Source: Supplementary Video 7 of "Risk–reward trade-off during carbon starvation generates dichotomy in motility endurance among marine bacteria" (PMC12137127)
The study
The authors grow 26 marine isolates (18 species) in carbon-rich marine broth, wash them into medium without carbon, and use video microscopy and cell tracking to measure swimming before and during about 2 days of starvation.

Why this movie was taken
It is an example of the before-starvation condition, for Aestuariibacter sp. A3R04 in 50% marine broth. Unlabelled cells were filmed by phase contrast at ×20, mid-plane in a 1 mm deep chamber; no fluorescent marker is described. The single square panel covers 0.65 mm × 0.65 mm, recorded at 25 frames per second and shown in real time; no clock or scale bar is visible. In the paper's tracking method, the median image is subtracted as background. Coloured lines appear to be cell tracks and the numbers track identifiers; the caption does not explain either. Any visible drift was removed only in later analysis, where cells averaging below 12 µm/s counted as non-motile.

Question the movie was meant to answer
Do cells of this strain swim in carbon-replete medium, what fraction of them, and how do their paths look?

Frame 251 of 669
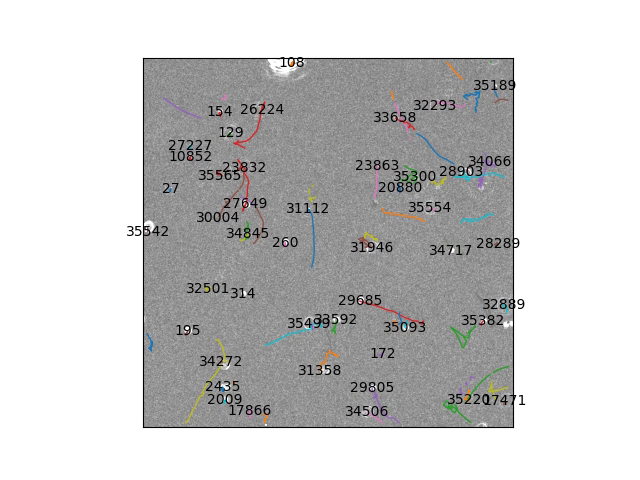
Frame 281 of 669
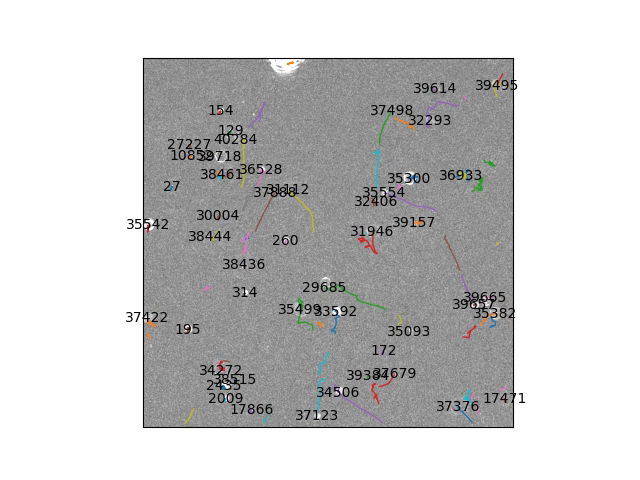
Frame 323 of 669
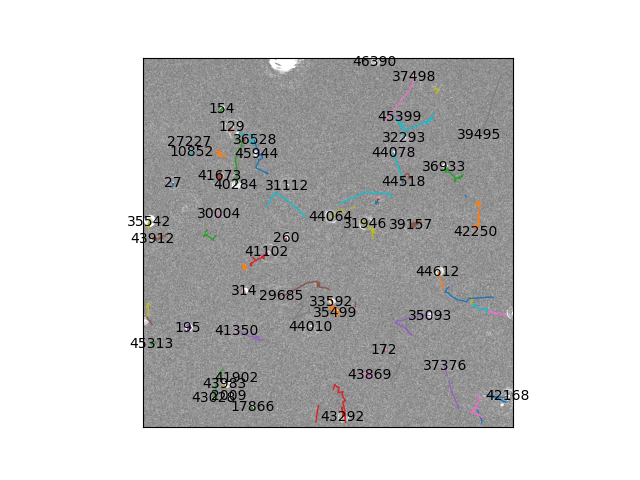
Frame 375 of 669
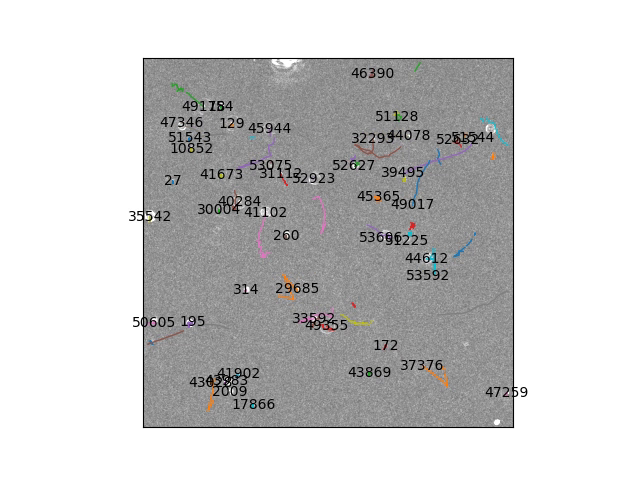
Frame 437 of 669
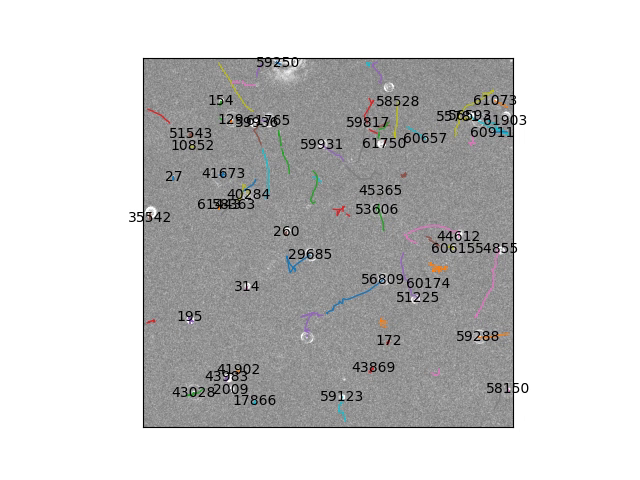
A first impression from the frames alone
A fast fed swimmer stops, drifts passively for seconds, then swims again. Frames: 31112 runs in at about 75 µm/s, stops at about frame 268, stays one sharp point moving only with the drift until about frame 360, then restarts and runs at about 55 µm/s. Knowledge: some single-flagellum bacteria stop by halting or braking the motor, but the run-reverse-flick scheme has no seconds-long stop. Inference: propulsion was lost and regained, by motor pausing, loss of ion-motive force, or entanglement. If common, such stops would make some of the 'non-motile' fraction temporary.

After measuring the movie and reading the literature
A swimming bacterium stalls three seconds, then resumes
In rich medium, one fast-swimming marine bacterium stopped for about three seconds, drifted along with the fluid, and then swam off again; it was the only complete stop of this kind among 267 moving track pieces in the movie, and its cause was not tested.

What could not be tested comes first: flagella and membrane potential are not visible, there is no second fed movie of this strain, and the cause of the stop is therefore unknown.

What is seen is solid but single: 1 complete stop of at least 1 s, with fast swimming on both sides, in 267 motile track segments covering 599 s. Cell 31112 of Aestuariibacter sp. A3R04, in carbon-rich medium, swims in at about 86 µm/s, rests from frame 269 to 337 (2.7 s), shifts slowly until about 359, and then swims again at up to about 74 µm/s.

Two refutations were tried. Was it a different object? Averaging the site in the drifting frame shows nothing before arrival or after departure, and the path is continuous, separate from a cell that passes beneath. Did it swim along the optical axis? Its faint diffraction ring arrives and leaves with it and stays at 7.1-7.7 px over 269-347, with 6.3 px just before and 8.0 px just after. Depth is uncalibrated, but sustained fast axial swimming should have changed the ring more (inference).

The best reading is a temporary loss of propulsion, perhaps a motor pause. Two measurements go against a simply free, idle cell: its sideways scatter (0.16 px) is below all eight passive objects in the same frames (0.41-1.24 px), though some reach such values at other times, and its drift lies at the fast edge of their range. The restart is also slow and turns back. A snagged filament therefore remains a serious rival. The initially near-forward restart and later short halts favour the motor.

The same search in parts of three other movies found one candidate, unverified, in fed V. anguillarum 12B09 (1 of 496 segments), and none in YB1 after 8 h starvation (0 of 116) or fed FF-500 (0 of 268). The count gives no support to temporary stops explaining much of the non-motile fraction; stops longer than a track would be missed.

The source paper infers pausing during starvation from flagella counts (Fig. 2) and says its duration cannot be reliably determined. Its per-track averaging would hide this event. I viewed Figs 1 and 2 only; the Extended Data figures remain unopened. Pauses in liquid are already described for other single-flagellum bacteria. What is left as new is one timed example in a fed Aestuariibacter cell: worth a note and longer tracking, not a discovery claim.

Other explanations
1) Filament snagged, or cell tethered to an unseen strand drifting with the fluid: about 30%. For: lowest scatter of any object compared in the same frames (0.16 against 0.41-1.24 px); slow, turning escape at 359-390. Against: nothing visible at the site before or after; some passive objects reach equally low scatter in other windows (129: 0.0; 2009: 0.15; 27, 260: about 0.2); labels are read to about half a pixel and the overlay hides much of the cell.
2) Powered without net travel (rapid forward-reverse or spinning): about 10%. Not excluded at 12.5 usable frames/s. Against: low scatter.
3) Swimming along the optical axis: about 3%. Against: nearly constant ring over about 3 s, although depth is uncalibrated.
4) Identity swap or another object at the site: about 2%. Against: checks.
5) Attachment to a wall: not plausible if filmed mid-plane in a 1 mm chamber (Methods).

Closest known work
Nearest opened: PMC13188907 (passages read; P. aeruginosa). It describes earlier liquid pauses (Cai et al., its ref. 13, original not opened) as sudden near-zero speed then continuation in the same direction, and puts pauses under 1% of motility events in bulk liquid. Same: stop and resume in liquid by a single-flagellum cell. Differs: species; this cell soon turned back; its own new pauses need confinement.
PMC8478464 (opened; V. cholerae): cites swimming pauses in P. putida, P. aeruginosa and Azospirillum and motor pauses in E. coli, Rhodobacter and P. aeruginosa.
PMC9198570 (abstract only): Rhodobacter sphaeroides runs punctuated by short stops of a locked single flagellum.
PMC12137127 (source, opened): infers pausing during starvation, does not time it.
Left as new: one timed example in a fed Aestuariibacter cell.

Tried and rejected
Identity swap with passing cell 37888 or at the zigzag of frames 375-391. A pre-existing particle marked by the ring (the ring travels with the cell). Axial swimming. Frequent pausing: of 10 slow episodes of at least 1 s in 267 motile segments, only 31112 was flanked on both sides. The detector split the 31112 stop in two (265-295 and 296-345), so it counts twice among the ten; 2009 also counts twice and 46390 was one-sided; these were not checked by eye. The same test recovered 31112 on half the frames. Short tracks and overlapping labels make the count a lower bound. Failed technical attempts: checks and the first label-reading versions; a check ended with an error after the blocks quoted.

